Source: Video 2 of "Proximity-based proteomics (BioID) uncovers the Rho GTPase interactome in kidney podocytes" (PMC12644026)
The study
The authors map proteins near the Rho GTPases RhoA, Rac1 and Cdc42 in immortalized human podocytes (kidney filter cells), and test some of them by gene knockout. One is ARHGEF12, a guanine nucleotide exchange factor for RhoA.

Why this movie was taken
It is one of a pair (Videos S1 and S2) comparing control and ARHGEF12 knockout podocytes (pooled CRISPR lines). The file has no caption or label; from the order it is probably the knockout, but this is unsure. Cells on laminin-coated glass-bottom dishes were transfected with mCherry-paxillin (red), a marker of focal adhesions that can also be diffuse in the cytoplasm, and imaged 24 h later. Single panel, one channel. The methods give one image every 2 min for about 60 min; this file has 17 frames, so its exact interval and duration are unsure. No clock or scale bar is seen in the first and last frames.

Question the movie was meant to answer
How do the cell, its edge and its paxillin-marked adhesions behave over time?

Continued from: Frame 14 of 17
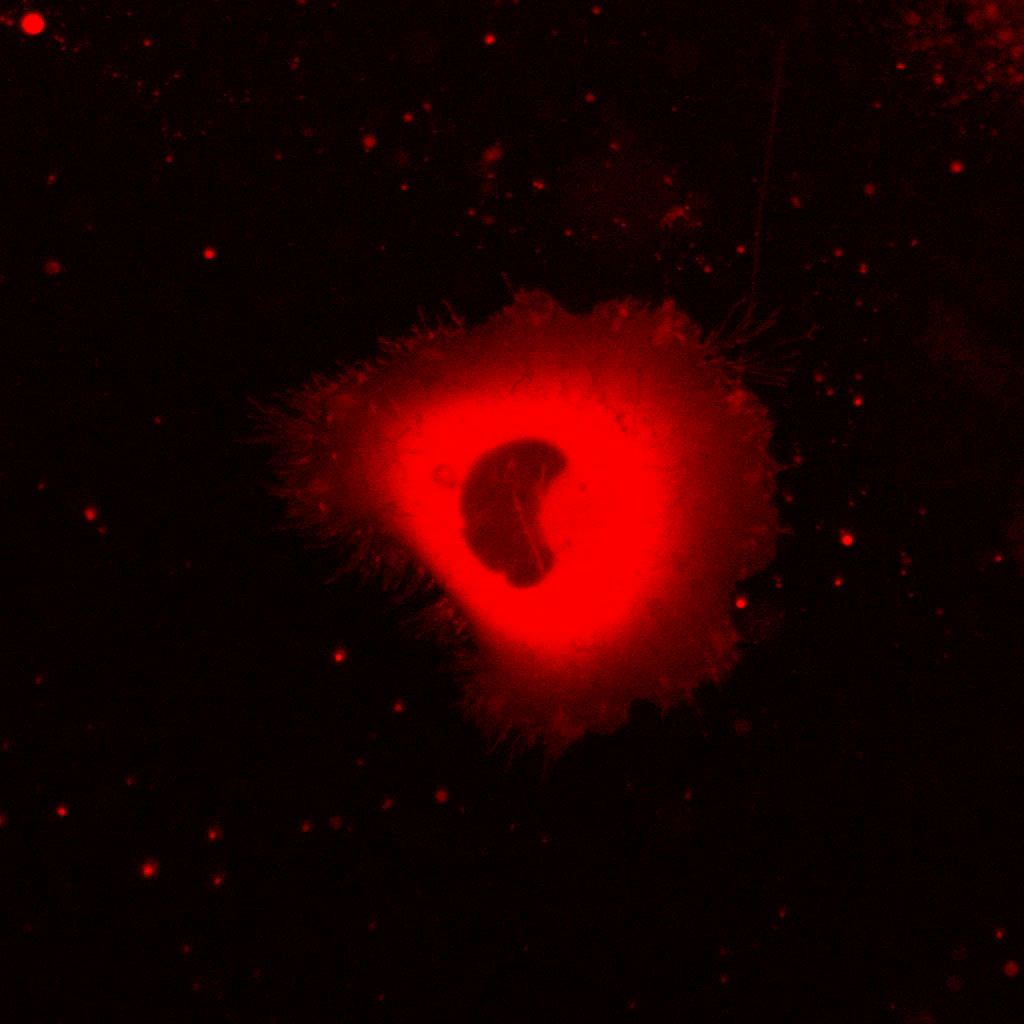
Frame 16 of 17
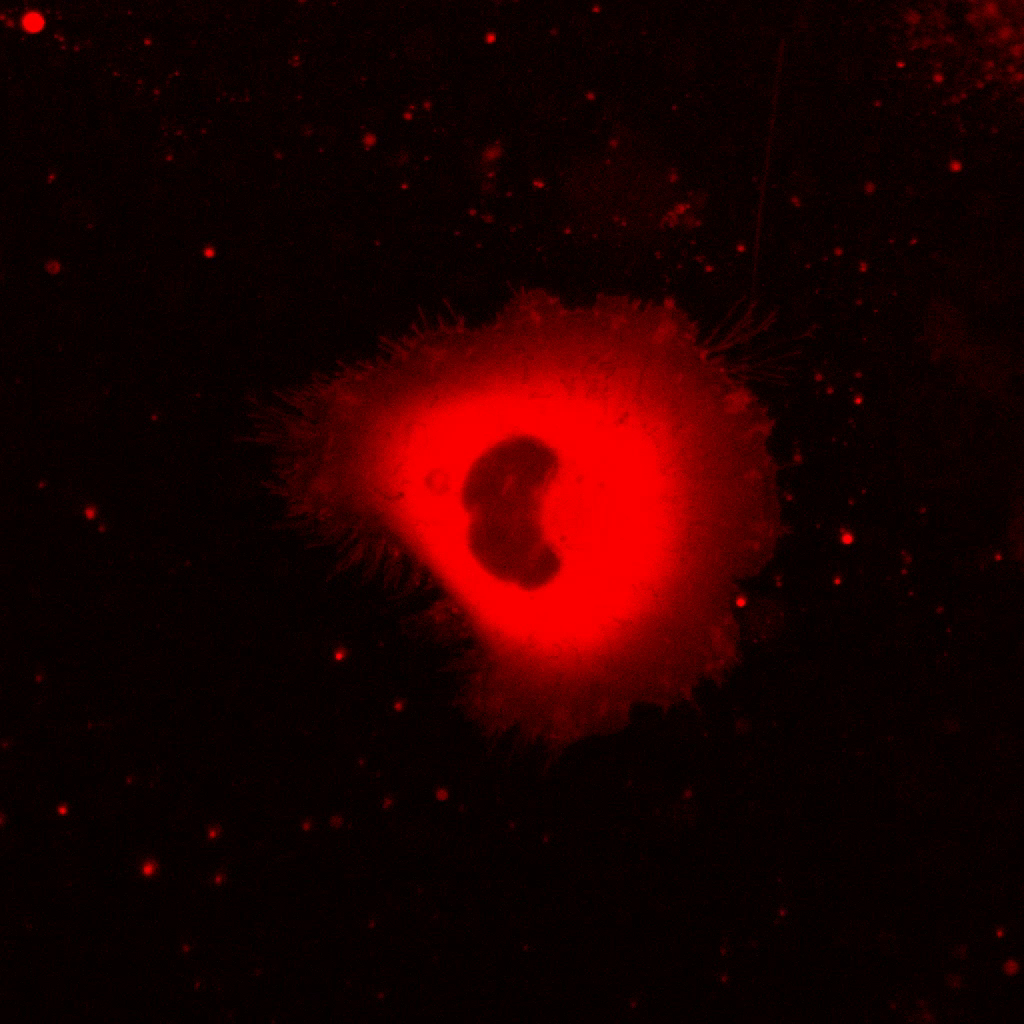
The podocyte's nucleus pinches inward at its outer side while the cell stays spread. A slight notch deepens steadily into a waist, opposite a hollow side that becomes shallower, and the small lower lobe stands out again. The notch starts to deepen while the diagonal groove and peripheral adhesions are still clear, so focus alone is a weaker explanation. Cytoskeletal forces are probably bending a soft, folded envelope, although neither actin nor microtubules are labelled.

The groove first shortens, then almost disappears, leaving only a short trace near its upper end that slants the other way, as many adhesion patches soften and the saturated cytoplasm broadens slightly. This fits a higher optical section and revives the idea that the groove lies on the nuclear underside, but it could also have flattened or moved.

The dark ring persists beside the nucleus with a slight outward shift, as a curled, mobile organelle could. Corner fibres stay attached, so the general softening of adhesions is poor evidence for widespread disassembly. Two edge changes are local: the upper filopodium shrinks back to a short stub, and the concave flank loses a little more lamella between its strands.

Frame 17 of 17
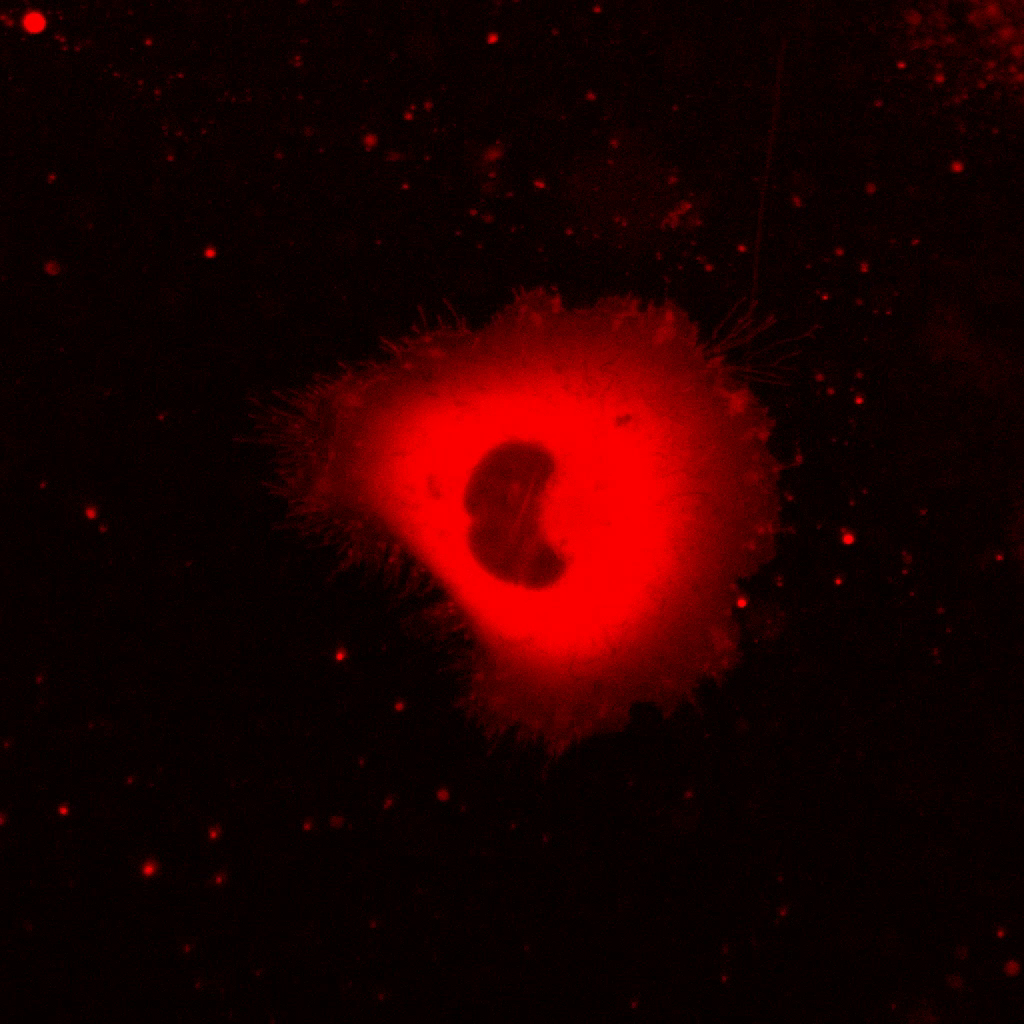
The podocyte ends the movie still spread and attached, with its nucleus indented from both sides. The outer notch persists as a narrower cleft, while the hollow side deepens again and the small lower lobe blends into a smoother crescent. Fine, straight, nearly parallel streaks now cross the nucleus as the edge fibres and paxillin patches sharpen. They slant the opposite way to the earlier diagonal groove, by roughly 45 degrees, so they are not simply that groove back in focus. Either the nucleus or the structures pressing on it have shifted, or a different set of folds has entered the section. Taut cytoskeletal bundles remain a guess.

The dark ring beside the nucleus collapses to an irregular smudge, which again suits a curling organelle better than a vacuole.

A few large patches on the upper and right margins have lasted the whole movie, but the finer paxillin pattern differs greatly from the first frame, so adhesions were probably remodelled. The corner fibres remain. Over the movie the cell neither migrates nor retracts as a whole; its footprint shrinks by about 7%. The loss is uneven: the concave flank gives up about 30% of its visible lamella and the lower rim about a tenth, against about 5% along the upper margin, and the thick body shifts slightly away from the flank. This is slow, one-sided withdrawal between points that stay attached. Weak RhoA-driven contraction could produce it, but so could a normal, firmly attached cell, so it cannot identify the genotype.

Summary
A spread podocyte holds most of its shape by balancing actin protrusion, myosin contraction and integrin anchorage. Paxillin joins adhesions at the thin edge and exchanges with a soluble pool, which here fills the thick cell body. If the nominal 2-min interval applies, the 17 frames span about 32 min.

The cell stayed attached throughout but withdrew slowly on one side. Gaps opened between strands on the concave flank by frame 6 (about 10 min), the main one reached close to the cell body by frame 8, and strands kept separating to frame 17. This flank lost about 30% of its visible lamella, the whole footprint about 7%. One upper filopodium lengthened by frame 2, shrank by frame 6, extended again at frames 11–12 and was a stub by frames 16–17. The left lobe drew in by frame 4 and partly recovered. A paxillin ring inside the upper corner condensed into a cluster at frame 4, then split and dimmed by frame 8.

The nucleus also changed: lobed at frame 4, nearly continuous at frame 8, crescent-shaped with a diagonal groove at frame 14 (about 26 min), and indented from both sides, with streaks slanting the other way, at frame 17. Some real deformation or turning is likely, but focus contributed.

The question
This movie answers the question partly. The cell did not migrate, and most of its edge moved little. The exception is the concave flank, where the lamella withdrew between attached strands while the opposite margin held or filled in slightly. The fan of fibres at the upper corner persists from frame 1 to 17. Paxillin patches are small and peripheral. A minority last the whole movie, but the finer pattern changes steadily, more than debris on the dish does, so focus is not the whole cause and adhesions were probably remodelled. Focus changes and cell-body glare still prevent measuring single lifetimes.

In the companion movie (S1) a podocyte pulls in its tail and moves; its footprint shrinks by about 16% in a similar number of frames and 43% over its 50 frames. The present cell is more static. In A431 cancer cells, depleting ARHGEF12 slows protrusion–retraction cycles and shortens migration paths (PMC10724141), so the contrast would fit a knockout here. But the files are unlabelled, their intervals unsure and the cells few, so it cannot show genotype or the effect of ARHGEF12 loss.

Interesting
1. The nucleus is deeply folded, with straight streaks whose direction changes (frames 4, 14, 17). Cytoskeletal bundles may press grooves into a soft envelope. I am confident of the folding, moderately so of deformation, and unsure of the cause. The companion movie's podocyte has an even more divided nuclear profile, so this is not special to the present cell. Z-stacks with lamin, actin and microtubule labels, then acute depolymerisation of each filament system, would test this.

2. The concave flank withdraws as a ragged fringe, whereas in many contractile cells such edges are smooth, actin-lined arcs. It may lack a tensed arc, or its adhesions may release slowly. Confidence in the withdrawal is high, in the cause low. Actin imaging, phospho-myosin staining, traction microscopy and ARHGEF12 re-expression across many cells would discriminate.

3. A long straight fibre leads away from the fibre fan, faintly from frame 2 and clearly from frame 5. It reached the edge of the field at frame 6, lost its far end by frame 8 and then held. It could be a retraction fibre from earlier migration, and some nearby puncta could be migrasomes, which podocytes can release (PMC9023195). Confidence is low, because puncta across the dish may be transfection debris. A membrane dye, tetraspanin-4 labelling, longer imaging and a reagent-only control would help.

